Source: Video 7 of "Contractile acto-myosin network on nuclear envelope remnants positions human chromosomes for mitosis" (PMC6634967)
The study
The authors film live human U2OS cells in mitosis and ask how chromosome positions are regulated early in mitosis, and whether actin, myosin II and the LINC complex (which links the nuclear envelope to the cytoskeleton) play a part. The cells carry cdk1-as, so they can be held in G2 with the inhibitor 1NM-PP1 and released into mitosis together by washing it out.

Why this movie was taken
It compares two representative cells side by side. Left, "Control": a cell expressing a control construct (KASH∆L). Right, "LINC-DN": a cell expressing a dominant-negative LINC construct (SR-KASH). Both constructs are RFP-tagged, but RFP is not shown. Blue is H2B-cerulean (chromosomes); green is GFP-tubulin (microtubules, plus unincorporated tubulin). Widefield z-projections, one frame every 2 min, played at 600x speed; no clock is printed. An all-black panel apparently means that panel has no footage at that point. Scale bar 10 µm.

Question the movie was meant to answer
Does expressing LINC-DN alter chromosome behaviour, the spindle or the timing of mitosis compared with the control construct, and if so how?

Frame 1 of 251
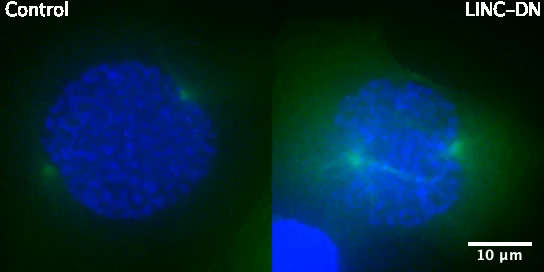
Both U2OS cells are in prophase, preparing to hand their chromosomes from an intact nucleus to a spindle. In each, H2B shows chromatin condensed into short threads and clumps but still confined within a nuclear outline, unlike the smooth nucleus of the LINC-DN cell's neighbour, probably in interphase. The control's two centrosomes, marked by GFP-tubulin, sit at opposite edges of the nucleus about 24 µm apart. The LINC-DN cell's are only about 16 µm apart, and one overlies the chromatin about 5 µm inside its edge, sending a microtubule bundle across the nucleus. LINC disruption misplaces prophase centrosomes in other human cells (PMC10791920), but one cell cannot show that here. Neither cell has a spindle.

Normally, envelope breakdown lets microtubules reach kinetochores, and motors and attachments gather the chromosomes into a metaphase plate before anaphase. The LINC complex couples the envelope to the cytoskeleton: SUN proteins in the inner membrane bind the KASH domains of nesprins in the outer membrane. SR-KASH is expected to occupy SUN and displace nesprins, whereas KASH∆L should not. The comparison tests whether losing this link leaves chromosomes more scattered as the spindle forms, delaying their capture and alignment. The two cells' different starting shapes could simply be cell-to-cell variation.

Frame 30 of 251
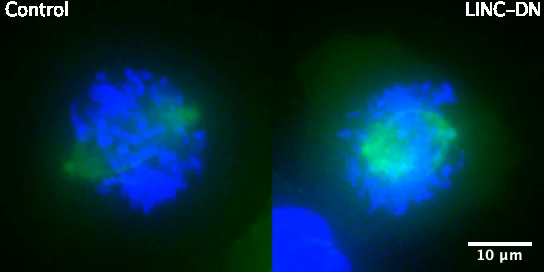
Both cells break down their nuclear envelopes and enter prometaphase within about 8 min. The LINC-DN cell goes first, between about 4 and 6 min: it loses the microtubule bundle across its nucleus as its asters expand among the chromosomes. The control follows about one time point later, at roughly 6-8 min, when microtubule fibres from both poles push into the chromatin and part it. The envelope itself is unlabelled, so breakdown is inferred from this invasion and the broken nuclear outline.

The control's chromosomes draw inward: the projected area enclosing them shrinks by about a quarter over the interval, against about a sixth in the LINC-DN cell, although the latter has had longer since breakdown. That fits a LINC-dependent inward force. In other human cell experiments a perinuclear actomyosin network contracts after breakdown and pushes peripheral and polar chromosomes inward (PMC13258745), but actin is not shown here. The control also began wider, and the LINC-DN cell is still rounding up from a spread shape. The LINC-DN chromosomes now ring a bright spindle, some arms outlying; neither cell has a metaphase plate. Absence of LINC coupling evidently does not stop this cell building a bipolar spindle.

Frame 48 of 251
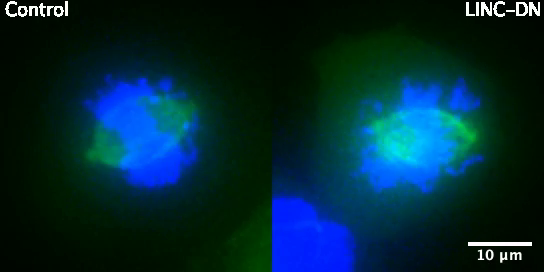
Both cells continue through prometaphase over about three time points (roughly 6 min), but the control gathers its chromosomes more effectively. Its spread falls from about 21 to 18 µm, and the gaps the spindle opened fill in. Most H2B now forms a broad band between two tubulin wedges nearly free of chromatin, with stragglers at the rim, some beside one pole. The poles also draw together, from about 22 to 17 µm apart, so spindle shortening or tilt may account for part of the compaction. Probably microtubule attachment and motor-driven congression are doing most of the work.

The LINC-DN cell's spindle sharpens into a spindle shape with curved fibre bundles. Its chromosomes narrow across the axis but stay about 20 µm spread along it, with arms and clusters protruding, including some beside a pole. It broke down its envelope first yet is less ordered, as delayed capture or congression would predict; one cell per condition cannot establish this. Neither has a finished plate.

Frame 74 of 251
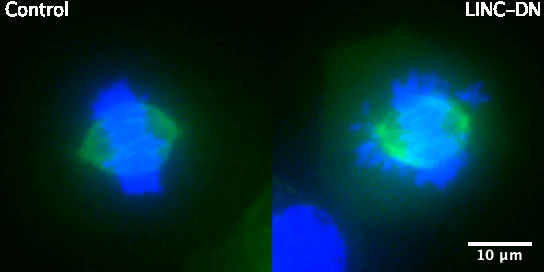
The control cell is finishing congression, while the LINC-DN cell gathers most chromosomes between its poles but leaves some outside them, about 8 min after the last note. In the control, the chromosomes beside one pole join the main mass first, and the last rim straggler follows. H2B now forms a near-metaphase plate across the spindle, still thick and ragged in the middle, with both polar regions almost chromatin-free. Its poles stay about 16-17 µm apart, so shortening explains little of this later ordering. Kinetochore capture and motor-driven congression are the probable cause.

The LINC-DN cell is not stalled: an arm beside one pole merges with the main mass, and the bulk of its H2B condenses into a ragged, plate-like band across the spindle. Yet clusters remain near or behind both poles, keeping the spread at about 20-22 µm. So congression works on chromosomes between the poles, and the shortfall is mainly in the polar ones. Chromosomes behind poles are known to engage the spindle less efficiently (PMC13258745) and must first be carried inward. The spindle shortens slightly and rounds (to about 14 µm), so tilt could broaden the projected chromosomes. Neither cell enters anaphase.

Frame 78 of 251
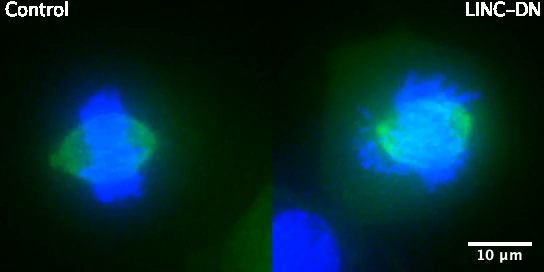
The LINC-DN cell is now pulling in some of its polar chromosomes, while the control refines a plate that is nearly complete, over about one 2-min time point. In the LINC-DN cell, the cluster beyond one pole moves inward and joins the chromosomes flanking the spindle, cutting the spread from about 21 to 19 µm. Clusters behind the other pole edge closer but stay outside. The poles hardly move, so inward transport is more likely than spindle shortening. This fits slow but working congression, probably by kinetochore capture and motors, rather than a block.

In the control, the last speck at the rim is no longer separate, and the plate becomes slightly thinner and straighter. Its spindle, still about 16-17 µm long, turns slightly and shifts about 4 µm toward one pole while a neighbouring cell's edge stays put. Cortical dynein pulling on astral microtubules could do this, but the cell itself may have moved. Neither cell has entered anaphase.

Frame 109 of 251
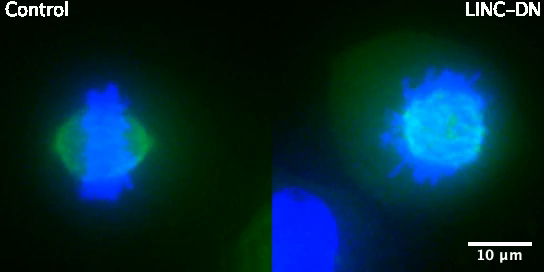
The LINC-DN cell first brings in more of its polar chromosomes and then seems to tip its spindle toward the viewing axis, over about five time points (10 min), while the control holds a metaphase plate without entering anaphase. During the first few minutes the LINC-DN spindle still lies largely in plane: most H2B forms a broad mass between the poles, and the clusters behind one pole close up on it. They dwindle to a single projecting piece and then reach the chromosome rim, so congression is slow but working.

The tubulin-rich poles then fade from opposite sides, tubulin patches appear within the spindle, and the chromosomes come to surround a nearly round spindle with arms pointing outward. This resembles a plate seen nearly end-on. Astral microtubules pulled by cortical dynein could turn it, but the cause is not visible. From here, tilt could hide remaining polar chromosomes, so alignment cannot be judged.

The control's plate straightens and its spindle levels out, staying bipolar at about 15 µm. It is probably awaiting final attachments and checkpoint release.

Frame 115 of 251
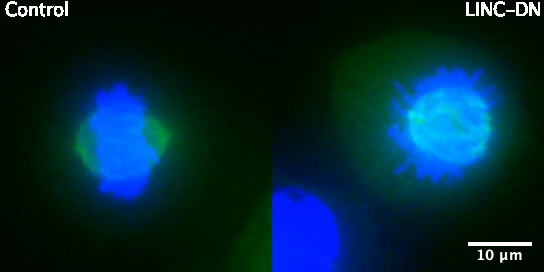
Both cells remain in metaphase and reposition their spindles in what looks like a single time point (about 2 min), with no sister separation. The control's spindle shifts about 3 µm toward one pole, reversing the earlier displacement, and tilts slightly. Its length stays near 15 µm, so it moves as a unit, probably through cortical dynein pulling on astral microtubules, though whole-cell movement is also possible. The plate broadens from roughly 6.5 to 8 µm, and some chromatin now bulges toward one pole. A slight roll of the spindle could show more of the plate's face; chromosome oscillation could also contribute. Alignment has therefore not necessarily been lost.

The LINC-DN cell's spindle moves about 1 µm while its neighbour's nucleus stays put. Its chromosome arms now radiate more distinctly around a round, tubulin-rich centre, strengthening the end-on reading: kinetochores probably sit on the spindle while arms extend outward. Residual polar chromosomes could still be hidden in this projection.

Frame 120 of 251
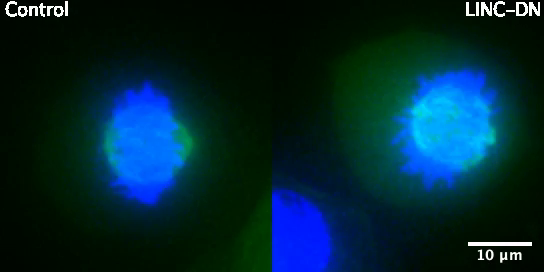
Both cells stay in metaphase and reorient their spindles in about one time point, with no gap opening between sister chromatids. The control's spindle moves about 4 µm further in the same direction as its last shift, so over about 4 min it has travelled roughly 7 µm and passed the position it held before its first excursion. That is one long return with overshoot rather than rapid rocking. A change in the balance of cortical dynein pulling on astral microtubules is a likely cause, though whole-cell movement remains possible. Its chromatin broadens along the axis by about 2 µm and covers more of both tubulin-rich polar regions, while the projected pole separation shrinks to about 14 µm. Those changes together favour the spindle tipping out of the imaging plane and exposing the plate's face over simultaneous loss of alignment on both sides, but a projection cannot exclude some scattering.

The LINC-DN spindle also seems to tip slightly: tubulin emerges along one edge and the longest chromosome arms no longer project as far. It remains nearly end-on, so alignment still cannot be compared. Neither cell shows that its checkpoint has been satisfied.

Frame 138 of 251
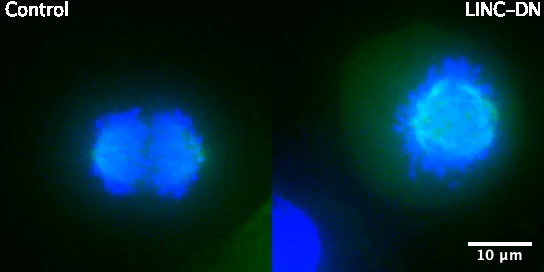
The control cell enters anaphase roughly 38-40 min after envelope breakdown, while the LINC-DN cell shows no clear sister separation. Over the preceding time points, the control's chromatin broadens to about 13 µm along the axis without a gap. In the last of them the plate also shortens from about 19 to 17 µm as arms draw in, so sisters may already be starting to part. Within the next 2 min, two H2B masses appear with centres about 8.5 µm apart. This implies that the checkpoint has been satisfied and APC/C-activated separase has cut cohesin. Kinetochore fibres probably pull the sisters poleward while the spindle elongates, its poles moving from about 15 to 17.5 µm apart, though levelling could add to that. No chromosome is obviously left behind, which supports tilt rather than lost alignment as the cause of the earlier broadening.

The LINC-DN cell keeps its near-end-on rosette of radiating arms, about 16 by 20 µm, with small shifts. A small H2B speck sits just beyond its rim on one flank; it could be an arm tip or a separate body. The cell entered prometaphase first, so this suggests slower progression, but separation along the viewing axis could be hidden.

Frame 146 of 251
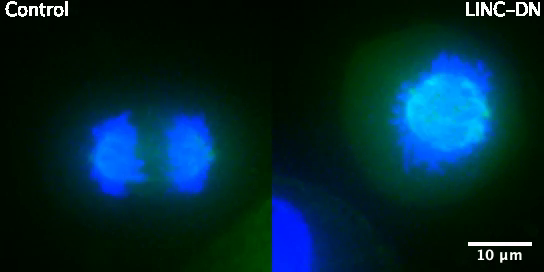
The control cell carries its sister chromatids further apart in one step (about 2 min), moving the centres of the two H2B masses from about 8.5 to 11 µm apart. The spindle poles themselves part by about 2 µm (from roughly 17.5 to 19.7 µm) and the masses' outer edges spread by a similar amount. Pole separation (anaphase B) therefore accounts for most of the new distance in this step, with shortening kinetochore fibres (anaphase A) adding less. Levelling of the spindle or chromatin compaction could contribute. The gap of about 5 µm now contains tubulin, as expected for interpolar microtubules, whose sliding helps drive elongation in human cells (PMC8098747). A few chromosome arms trail from one mass into the gap, but no continuous bridge or isolated chromosome is visible. Trailing arms are common while kinetochores lead.

The LINC-DN cell remains a near-end-on rosette while the control advances. Its chromatin and tubulin-rich centre looks smoother, probably from slight tilt, though early separation along the viewing axis cannot be excluded. Its displacement is partly shared by the neighbour's nucleus, so it is weak evidence for spindle motion.

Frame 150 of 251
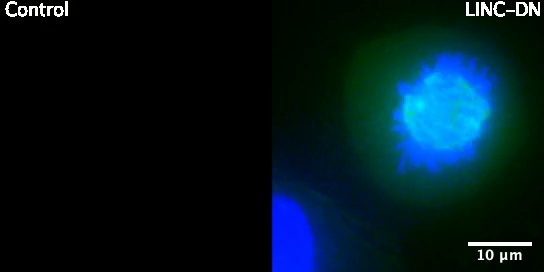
The LINC-DN cell still holds its sister chromatids together as far as can be seen, roughly 45 min after its envelope broke down; the control had entered anaphase by about 40 min after its own. H2B arms radiate from the rim as before, and the rosette stays about 16 by 20 µm. The likely reason is a spindle checkpoint kept active by one or more unattached kinetochores, perhaps on late-arriving polar chromosomes, but none can be identified here, and separation along the viewing axis could still be hidden.

Within the spindle, GFP-tubulin now shows clearer fibres and a brighter focus toward one side. This may be a pole lying off-centre over the plate, as a slight tilt would produce, so the spindle probably remains organised and mobile.

The control's footage has ended, so its later anaphase and cytokinesis are not shown; the black panel says nothing about that cell's fate.

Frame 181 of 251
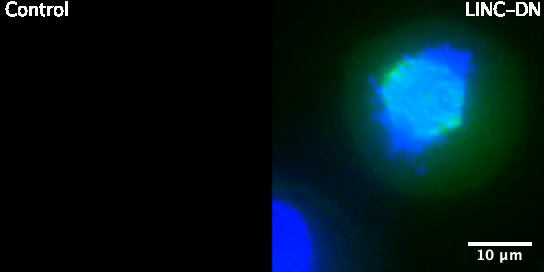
The LINC-DN cell is probably tipping its spindle back toward the imaging plane after about 8 min of little change. Its near-end-on rosette persists, with arms radiating all round. Then, within about 2 min, tubulin-rich regions emerge at opposite edges, roughly 12-13 µm apart. Chromosome arms largely withdraw from the edge beside one of these likely poles and now project mainly to the two flanks between them, as expected of a plate seen obliquely. This strengthens the end-on reading and indicates that the spindle is still bipolar. Cortical dynein pulling on astral microtubules is a likely cause.

No gap divides the H2B, roughly 55 min after envelope breakdown, so the cell apparently outlasts the control's roughly 38-40 min, consistent with a prolonged checkpoint delay. However, the change could also include the start of anaphase, hidden by tilt. A small H2B speck lies off one flank, where an arm projected one time point earlier and where a similar speck showed about 14 min before. It is probably an arm tip or outlying chromosome, not proof of misalignment.

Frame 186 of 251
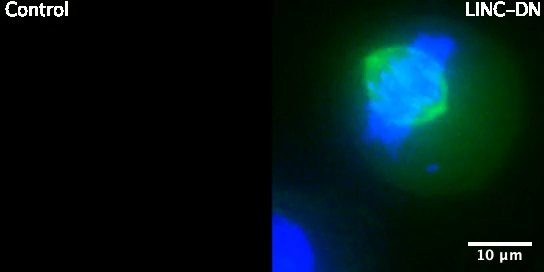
The LINC-DN cell tips its spindle further back toward the imaging plane in one time point (about 2 min), which supports the last note's reading of an obliquely viewed plate. Two tubulin-rich poles now stand clear of most chromatin, their projected separation rising from about 12 to 14 µm, and the remaining outer H2B gathers at the two flanks between them. The spindle also shifts about 3 µm toward one pole and now sits off-centre in the rounded cell, probably pulled by cortical dynein through astral microtubules.

The small H2B speck does not follow. Its gap from the main mass roughly doubles, from about 3 to 6 µm, so it is probably an outlying chromosome or fragment rather than the arm tip I favoured. If it carries an unattached kinetochore, it could be keeping the checkpoint active; H2B alone cannot show this. No gap divides the main chromatin, so anaphase is still not evident.

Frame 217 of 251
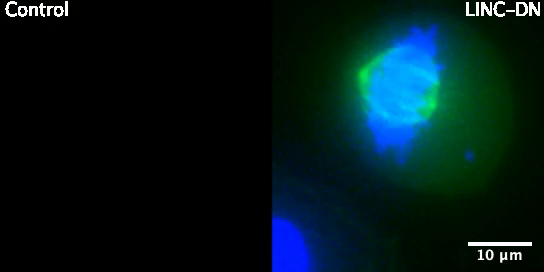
The LINC-DN cell remains in metaphase for about five more time points (10 min), having aligned most of its chromosomes. The spindle first levels further, exposing tubulin-rich regions almost free of H2B on both sides of a band about 6-8 µm thick, similar to the control's plate. This better view makes many hidden polar chromosomes unlikely, so congression was probably delayed rather than blocked.

Chromatin then covers more of the spindle, and the projected pole separation falls from about 14 to 12-13 µm as the axis turns slightly. With no gap between sisters, renewed tipping, probably through cortical dynein, explains this better than anaphase.

The small H2B body lingers, then moves about 6 µm toward the cell's far side, widening its gap from the main mass to about 8 µm. It appears unattached to the spindle: perhaps an outlying chromosome or a fragment without a kinetochore. If it carries an unattached kinetochore, it could help explain why anaphase is still not evident roughly 65-70 min after envelope breakdown; an acentric fragment could not signal in that way.

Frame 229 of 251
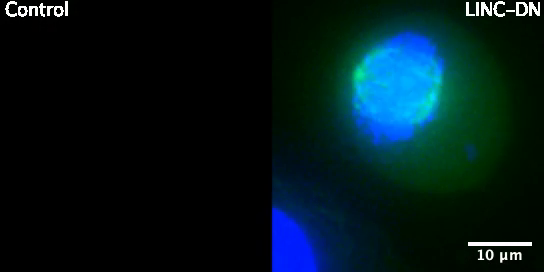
The LINC-DN cell may be starting anaphase, roughly 70 min after envelope breakdown, although no clear gap between sister masses is visible. At first chromatin only covers slightly more of the spindle. Then, within about one time point, the long arms at the flanks draw in, cutting the extent along the plate from about 23 to 20 µm, while chromatin spreads over both tubulin-rich poles and the spindle's projected pole separation rises by about 1 µm. The control's chromatin shortened along the plate and broadened in the same way one time point before its gap opened, which supports early anaphase. Separase cutting cohesin would free the arms and let kinetochore fibres pull the sisters poleward, giving two overlapping masses in a tilted view. More tilt alone could also bring chromatin over the poles, but it explains the loss of protruding arms less well.

The outlying H2B body stays far from the spindle but becomes fainter and longer, perhaps two-lobed. Sisters separating without spindle attachment would look like this, as would rotation or defocus. If this is anaphase, that body did not block the checkpoint indefinitely.

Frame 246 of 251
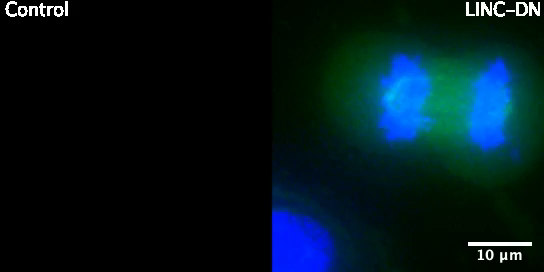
The LINC-DN cell clearly enters anaphase about 72-74 min after envelope breakdown, versus roughly 38-40 min in the control. Over three time points its H2B splits into two masses whose centres move from about 9 to 11.5 to 13 µm apart, confirming that the checkpoint has been satisfied and sister cohesion lost. The poles keep parting throughout, from about 13.5 to 16.5, 18 and 20 µm, nearly keeping pace with the masses. Spindle elongation therefore supplies most of the separation, levelling may add to it early on, and kinetochore-fibre shortening probably adds less. Tubulin fills the widening midzone, where a few arms trail without a continuous bridge. The cell elongates and its outline dips slightly beside the midzone, perhaps the start of furrowing, but no definite furrow shows.

The outlying H2B body did not prevent anaphase. It looks briefly two-lobed but never resolves into two separated pieces, weakening my sister-separation idea. It ends faintly beside one mass, first because that mass approaches it and then as both move together.

LINC disruption thus leaves a working bipolar spindle and segregation here. Slow congression could explain the delay, but one cell per condition cannot establish that.

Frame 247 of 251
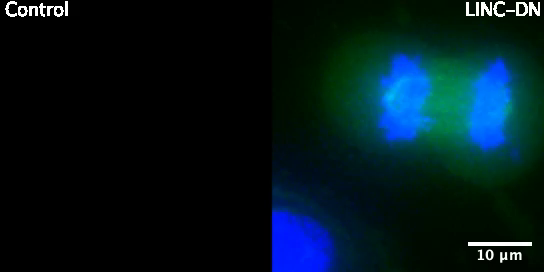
The LINC-DN cell shows no measurable change: it stays in mid-to-late anaphase, with its two H2B masses still about 13 µm apart, GFP-tubulin filling the midzone between them, and the same few arms trailing from one mass. The two frames repeat a single 2-min time point, so this stillness does not mean that sister movement has paused.

The cell shows no definite cleavage furrow yet, and the outlying H2B body remains faint beside one mass. Whether it will be taken into that daughter's nucleus or left outside as a micronucleus cannot be judged from here. The conclusion from the last note stands: this cell segregates its chromosomes on a bipolar spindle despite LINC disruption, but enters anaphase later than the control.

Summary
Each cell dismantles its nucleus, captures condensed chromosomes on a bipolar spindle, and separates the sisters once the checkpoint is satisfied. Each 2-min time point lasts six movie frames, so the film covers about 82 min. Both cells start in prophase with separated centrosomes. Nuclear invasion by microtubules, implying envelope breakdown, occurs at about 4-6 min in the LINC-DN cell and 6-8 min in the control.

The control's chromosome spread falls from about 27 to 18 µm by about 16 min, and a near-complete plate forms by about 25 min. After shifting and tilting its spindle, it enters anaphase at about 46 min, roughly 38-40 min after breakdown. Its footage then ends.

The LINC-DN cell also builds a bipolar spindle and gathers most chromosomes into a band, but some linger near or behind the poles until about 30 min. Its spindle then turns nearly end-on, hiding alignment, and tips back at about 60-64 min, revealing a plate. Anaphase probably starts at about 76 min and is clear at 78 min, roughly 70-74 min after breakdown. In both cells most of the measured anaphase separation comes with pole separation. Neither cell shows definite cytokinesis.

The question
Partly. In these two cells, LINC-DN accompanies weaker early chromosome gathering and persistent polar chromosomes (frames 30-95), and later anaphase: roughly 70-74 min after breakdown (frames 228-239) versus 38-40 min (frame 138). Bipolar spindle assembly and segregation of the main chromosome masses still succeed (frames 186 and 247). Another pair of cells from the study, stained for DNA, shows a similar contrast over 24 min: a control plate against LINC-DN chromosomes trailing away from the band. This fits LINC coupling helping to bring chromosomes inward for prompt capture; elsewhere, a contracting perinuclear actomyosin network does this (PMC13258745). However, starting shapes and centrosome positions differed (frame 1), end-on tilt obscures LINC-DN alignment from about frame 102 to 181, and envelope breakdown is inferred. The delay also outlasts the plate-like view from frame 186, so slow congression of the main group may not explain all of it. One cell per condition cannot establish cause.

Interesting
1. The LINC-DN cell has a small H2B body away from its spindle (frames 181-247; a similar speck shows at frames 132-143). It could be an unattached chromosome or an acentric fragment. In other human cells, chromosomes outside the spindle region become wrapped in endomembranes, delay anaphase through the checkpoint and promote micronuclei (PMC9066052). I am fairly sure the body is separate, but unsure of its identity. Labelling centromeres, Mad2 and ER, then following the daughters, would distinguish these.

2. Both spindles reorient in metaphase: the control shifts about 4 µm one way, then about 7 µm back over two time points, and the LINC-DN spindle probably turns end-on. Cortical dynein is a plausible driver; movement is clear, but tilt is inferred. 3D imaging with LGN or dynein depletion, across many cells, would test the driver and any LINC effect.

3. The LINC-DN prophase centrosomes are closer together, and one overlies the nucleus rather than its edge (frame 1). LINC loss misplaces prophase centrosomes in RPE-1 cells by delaying dynein loading on the envelope (PMC10791920), so poor pole placement could add to the later chromosome problems. I am sure of the positions but not of the cause. Tracking centrosomes and the envelope in 3D in many control and LINC-DN cells, and relating pole position to polar chromosomes, would test it.

